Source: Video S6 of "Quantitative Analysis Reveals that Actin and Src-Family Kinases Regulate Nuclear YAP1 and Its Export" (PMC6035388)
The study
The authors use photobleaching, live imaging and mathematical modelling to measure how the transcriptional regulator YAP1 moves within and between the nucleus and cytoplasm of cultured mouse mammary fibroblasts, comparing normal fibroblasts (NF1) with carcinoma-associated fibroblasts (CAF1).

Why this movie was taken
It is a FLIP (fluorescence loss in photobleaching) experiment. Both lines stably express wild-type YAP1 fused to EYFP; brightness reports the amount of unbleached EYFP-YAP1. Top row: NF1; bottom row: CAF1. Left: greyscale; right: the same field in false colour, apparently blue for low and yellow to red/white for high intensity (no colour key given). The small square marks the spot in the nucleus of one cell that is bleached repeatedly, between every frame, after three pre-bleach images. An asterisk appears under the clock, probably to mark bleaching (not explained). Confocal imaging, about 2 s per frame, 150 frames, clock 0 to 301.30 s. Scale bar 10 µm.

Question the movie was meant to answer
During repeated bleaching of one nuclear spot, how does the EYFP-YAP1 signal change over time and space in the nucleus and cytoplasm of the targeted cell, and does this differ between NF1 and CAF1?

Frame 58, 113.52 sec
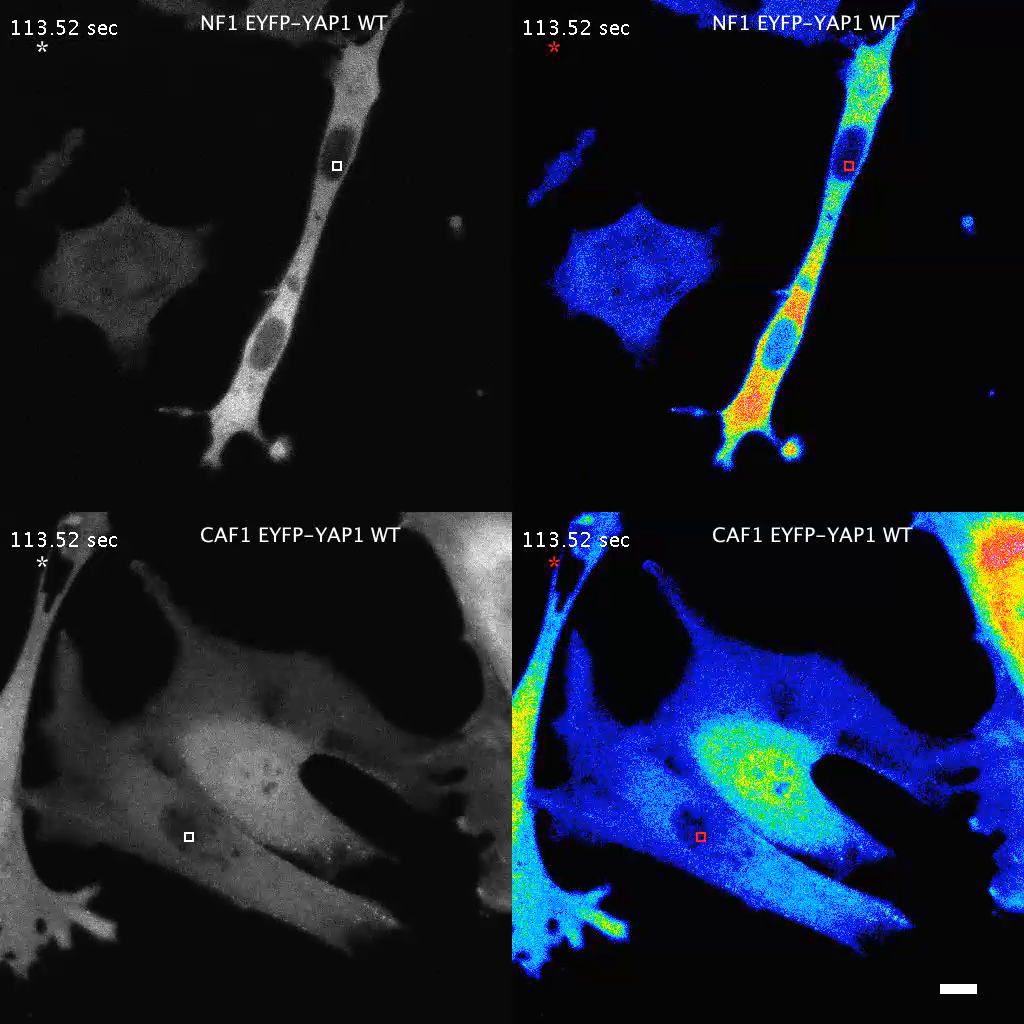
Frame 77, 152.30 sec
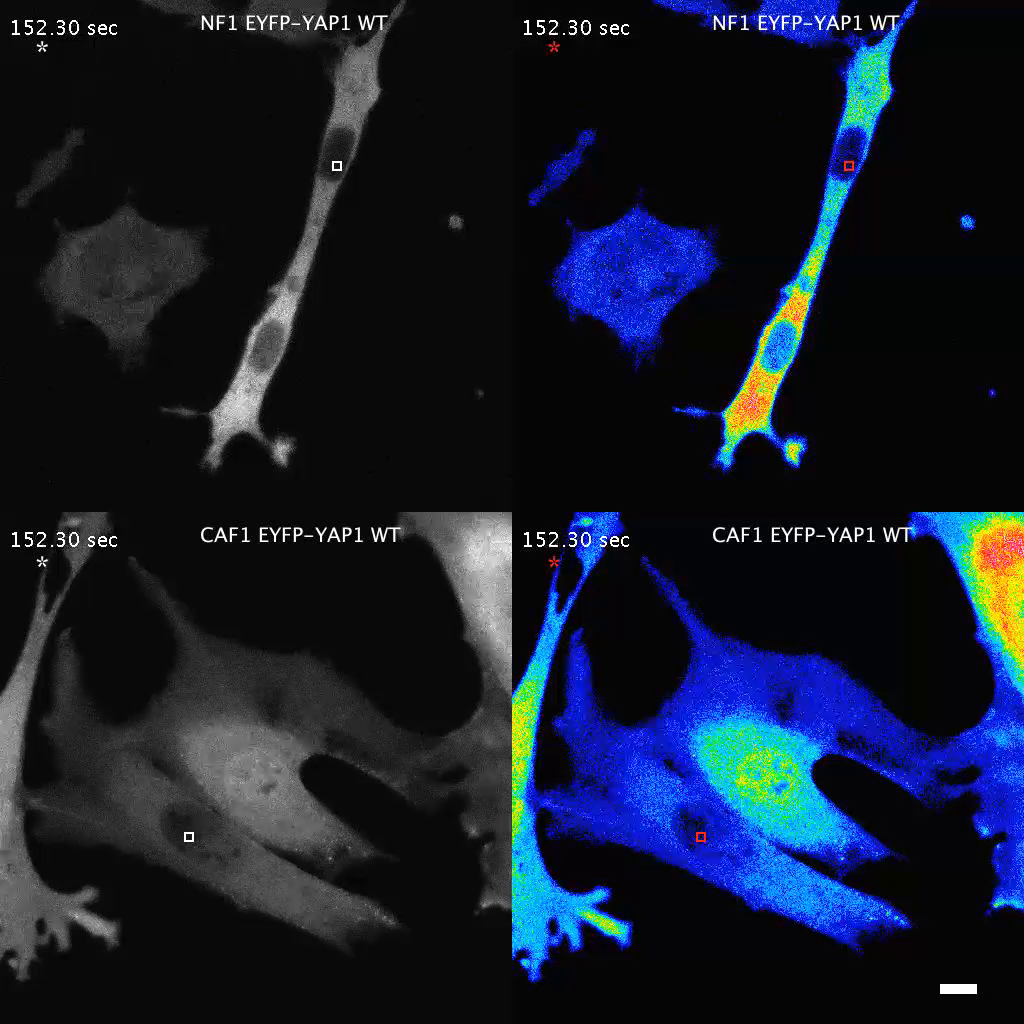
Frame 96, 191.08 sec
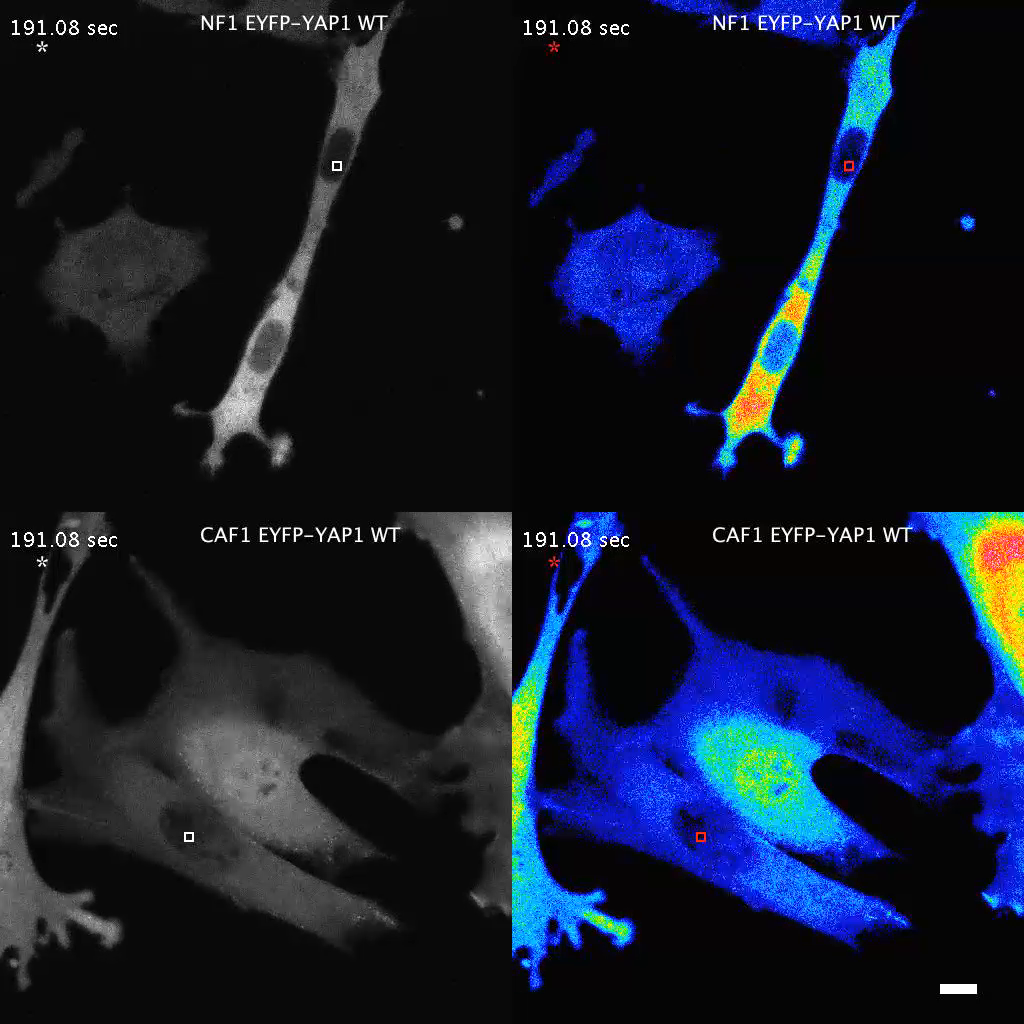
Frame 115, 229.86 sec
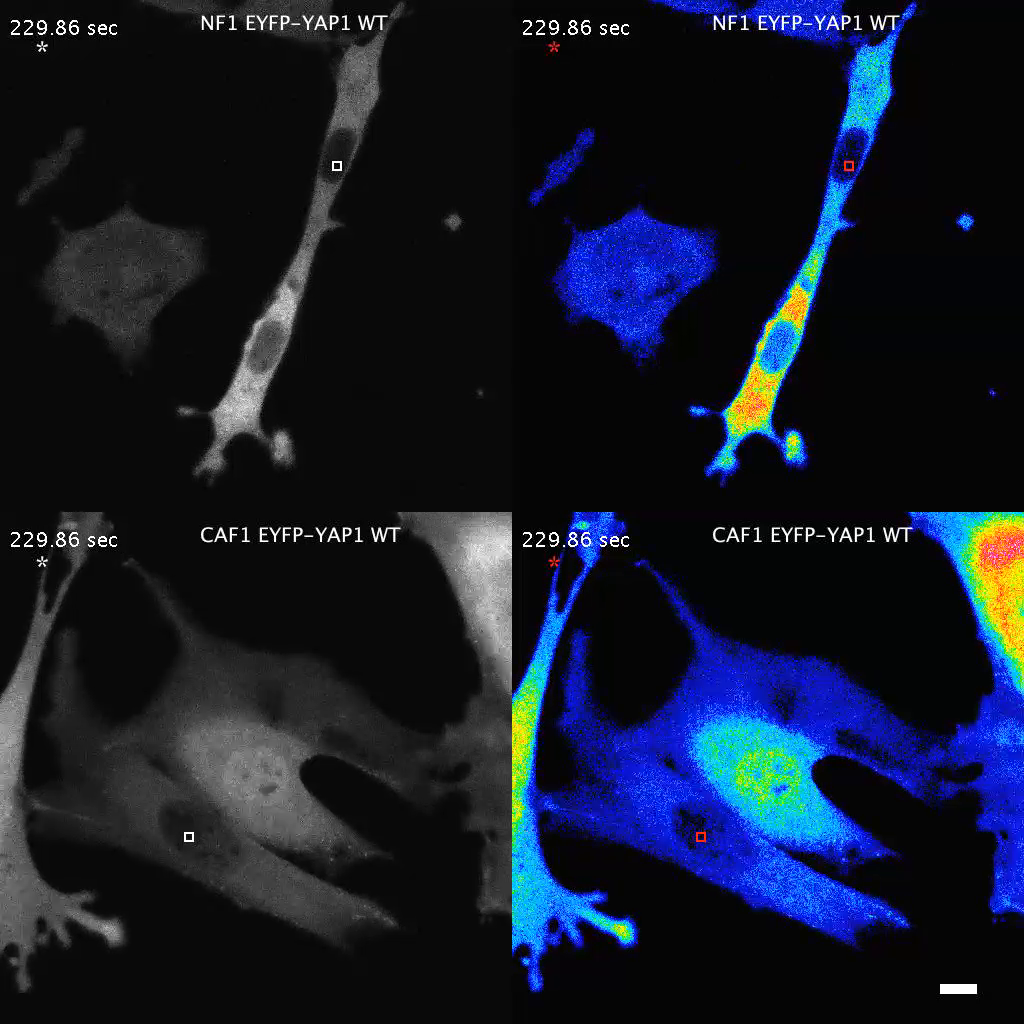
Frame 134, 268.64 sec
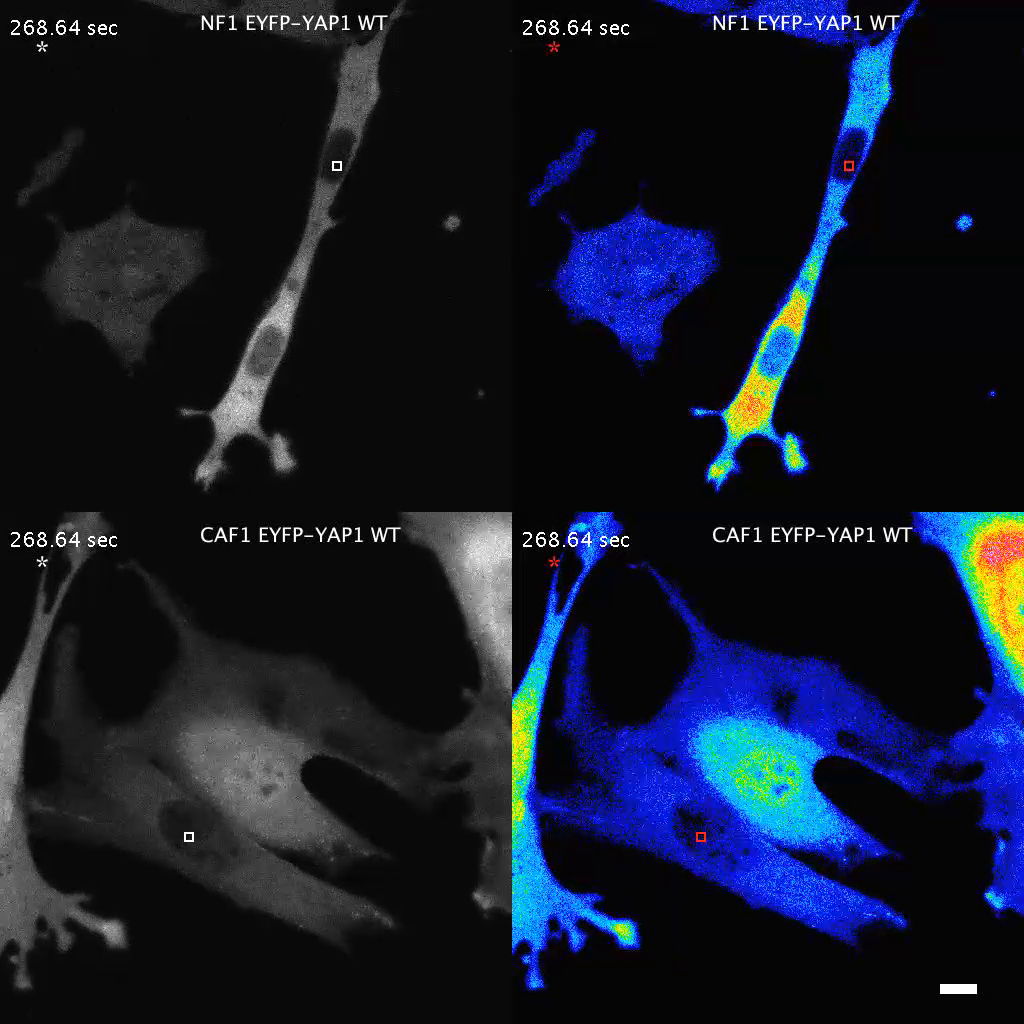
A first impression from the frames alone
A sharp step in EYFP-YAP1 loss divides the two-nucleus NF1 strand, suggesting two closely apposed cells or a sealed bridge. Seen: the cytoplasm on the targeted side drains steadily to about half, while the segment beyond the dim body fades no more than an untargeted cell, and the boundary between them sharpens instead of smoothing. Known: a soluble protein in open cytoplasm should relax a step a few micrometres wide within seconds to tens of seconds. Inference: YAP1 exchange is blocked or strongly restricted there. The two segments start with similarly high expression and the same low nuclear share, unlike the dim untargeted cell, so they could be sister cells after division, joined end to end or by a closed midbody remnant. The unintended barrier also matters for modelling: the targeted cell's cytoplasmic volume, and so any fitted rates, depends on where the cell ends.

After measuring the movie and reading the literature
Two touching cells mistaken for one strand
In one strand of fibroblast with two nuclei, repeated bleaching in one nucleus drained fluorescent YAP1 from that half only, while the other half faded no more than an untouched cell, so the strand is most likely two separate cells pressed together, although no membrane marker confirms it.

What could not be tested comes first: the movie has no membrane or midbody marker, no free-EYFP control and no z-stack, and this is one strand (n = 1).

The strand looks like one spindle-shaped cell with two nuclei. One nucleus is bleached about every 2 s. If the cytoplasm were shared, the second half should lose YAP1 too. It does not. By the last ten frames the targeted nucleus is at 0.15 of its start and its cytoplasm at 0.51 and 0.37, while cytoplasm beyond the second nucleus is at 0.87, matching an untargeted cell at 0.85. Four of four far-half patches stay at 0.96-1.03 of control; a wider set spans 0.95-1.08 with no fall toward the boundary, so a loss of up to about 5% could hide in the noise. With the paper's diffusion coefficient (19 µm²/s), open cytoplasm predicts 0.74.

The boundary is not as described. The crisp raw edge is mostly the dim body, already dark before bleaching. Normalised, the change is a ramp of about 12 µm that predicts held-out frames better than a sharp edge (rms 0.031 against 0.069). The step grows; narrowing is not established, because early fits are loose.

A long ramp could mean leakage. Against this, feeding it by diffusion while the far half loses 1-5% needs a coefficient of at most about 0.1-0.7 µm²/s (equal thickness assumed). Overlapping cell ends, each pixel mixing a draining and a non-draining cell, would explain it without flux. This is inferred: a quasi-steady gradient would fit the same curves, the mixing fraction is not fully constant, and my earlier hint of a slanted contact shrank to about 1 µm. The one-dimensional models favour a sealed boundary only modestly.

Comparison contacts are few. In the CAF1 panel, one of one contact shows a step: four of four targeted patches at 0.43-0.46, three of three neighbour patches at 0.75-0.80. But that neighbour lost more than two other cells (0.94), which is unexplained. In the other FLIP movie, zero of two contacts were clear.

Nothing identifies sisters. The joining tissue is 5-7 µm wide, and similar brightness is weak evidence.

All seven main figures were viewed; FLIP curves in Figs 4B, 6E and 6G do not show this pair. The paper outlines cytoplasm by hand near the nucleus with no flux at its edge, so the modelling concern is probably minor.

Conclusion: most likely an ordinary border between two cells, with little novelty.

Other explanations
1. Sister cells with a closed midbody or just after abscission (a subset of separate pools): about 15%, untested. For: similar brightness (142-195 counts v 40 and 27 in two other cells). Against: no mitosis seen; joining tissue is 5-7 µm wide, not a thin bridge; dim body is about 3-4 µm by eye, larger than a typical midbody.
2. Restricted but open bridge: about 9%. For: the ramp itself; free-permeability fit gives P about 0.035 µm/s; noise allows up to 5% far-half loss. Against: permeability barely identifiable (rms 0.0694 v 0.0707 sealed), and no far-half loss or gradient is detected.
3. One binucleate cell with open cytoplasm: about 2%. Against: mass balance; targeted cytoplasm above the nucleus drains almost uniformly over about 20 µm (0.49-0.55 at y50-122), so YAP1 spreads freely there.
4. Saturation, drift or splice artefact: about 1%. Against: clipping 0.1% or less; dim body and a control cell move 1 px or less.
5. Dim body as the barrier: unlikely. The ramp begins before it, and it falls with its surroundings (0.60 at y282). Its identity is unknown.

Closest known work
Nearest opened: PMC5780497 (passages). FLIP of GFP; states that delayed loss outside the bleach spot indicates hindered transport, by steric barriers or binding. Same logic; it treats the nuclear membrane and crowding within one cell, not a cell-cell contact.
PMC13743039 (opened, passages): C. elegans sister cells with an unresolved bridge pass photoconverted Dendra2 within minutes, and cutting the bridge stops it. The opposite outcome, with a severing control; different cells and method.
PMC6035388 (source, opened): assumes zero flux at the cell edge; this pair not analysed.
PMC5210496 and PMC6174351 (not opened, openings only): FRAP across cyanobacterial septal junctions; midbody review.
Left as new: only this one example, which adds no new principle. That separate cells do not share a soluble protein is established knowledge.

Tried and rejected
Withdrawn after re-check: the slanted contact (half-points only about 1 µm apart) and the mmc9 CAF1 S94A contact as a repeat (targeted 0.59 and 0.93, far end 0.59, neighbour 0.73 and 0.57, another cell 0.61, a check: ambiguous; of four paths in a check one showed a step, two did not, one crossed background). CAF1 5SA also ambiguous (targeted patches 0.37 and 0.66, neighbour 0.71; second neighbour patch 0.05 invalid because of movement or background). Row-wise profile at y>314 and y162-170 spoiled by nuclear movement and the drawn square. Automatic nucleus tracking found the square; replaced by cross-correlation. Free-D fits poorly identified. Many sigmoid fits before frame 80 and after 129 unconstrained. NF1 S94A process as an in-cell control: ratios 0.36-0.62, low resolution, inconclusive.

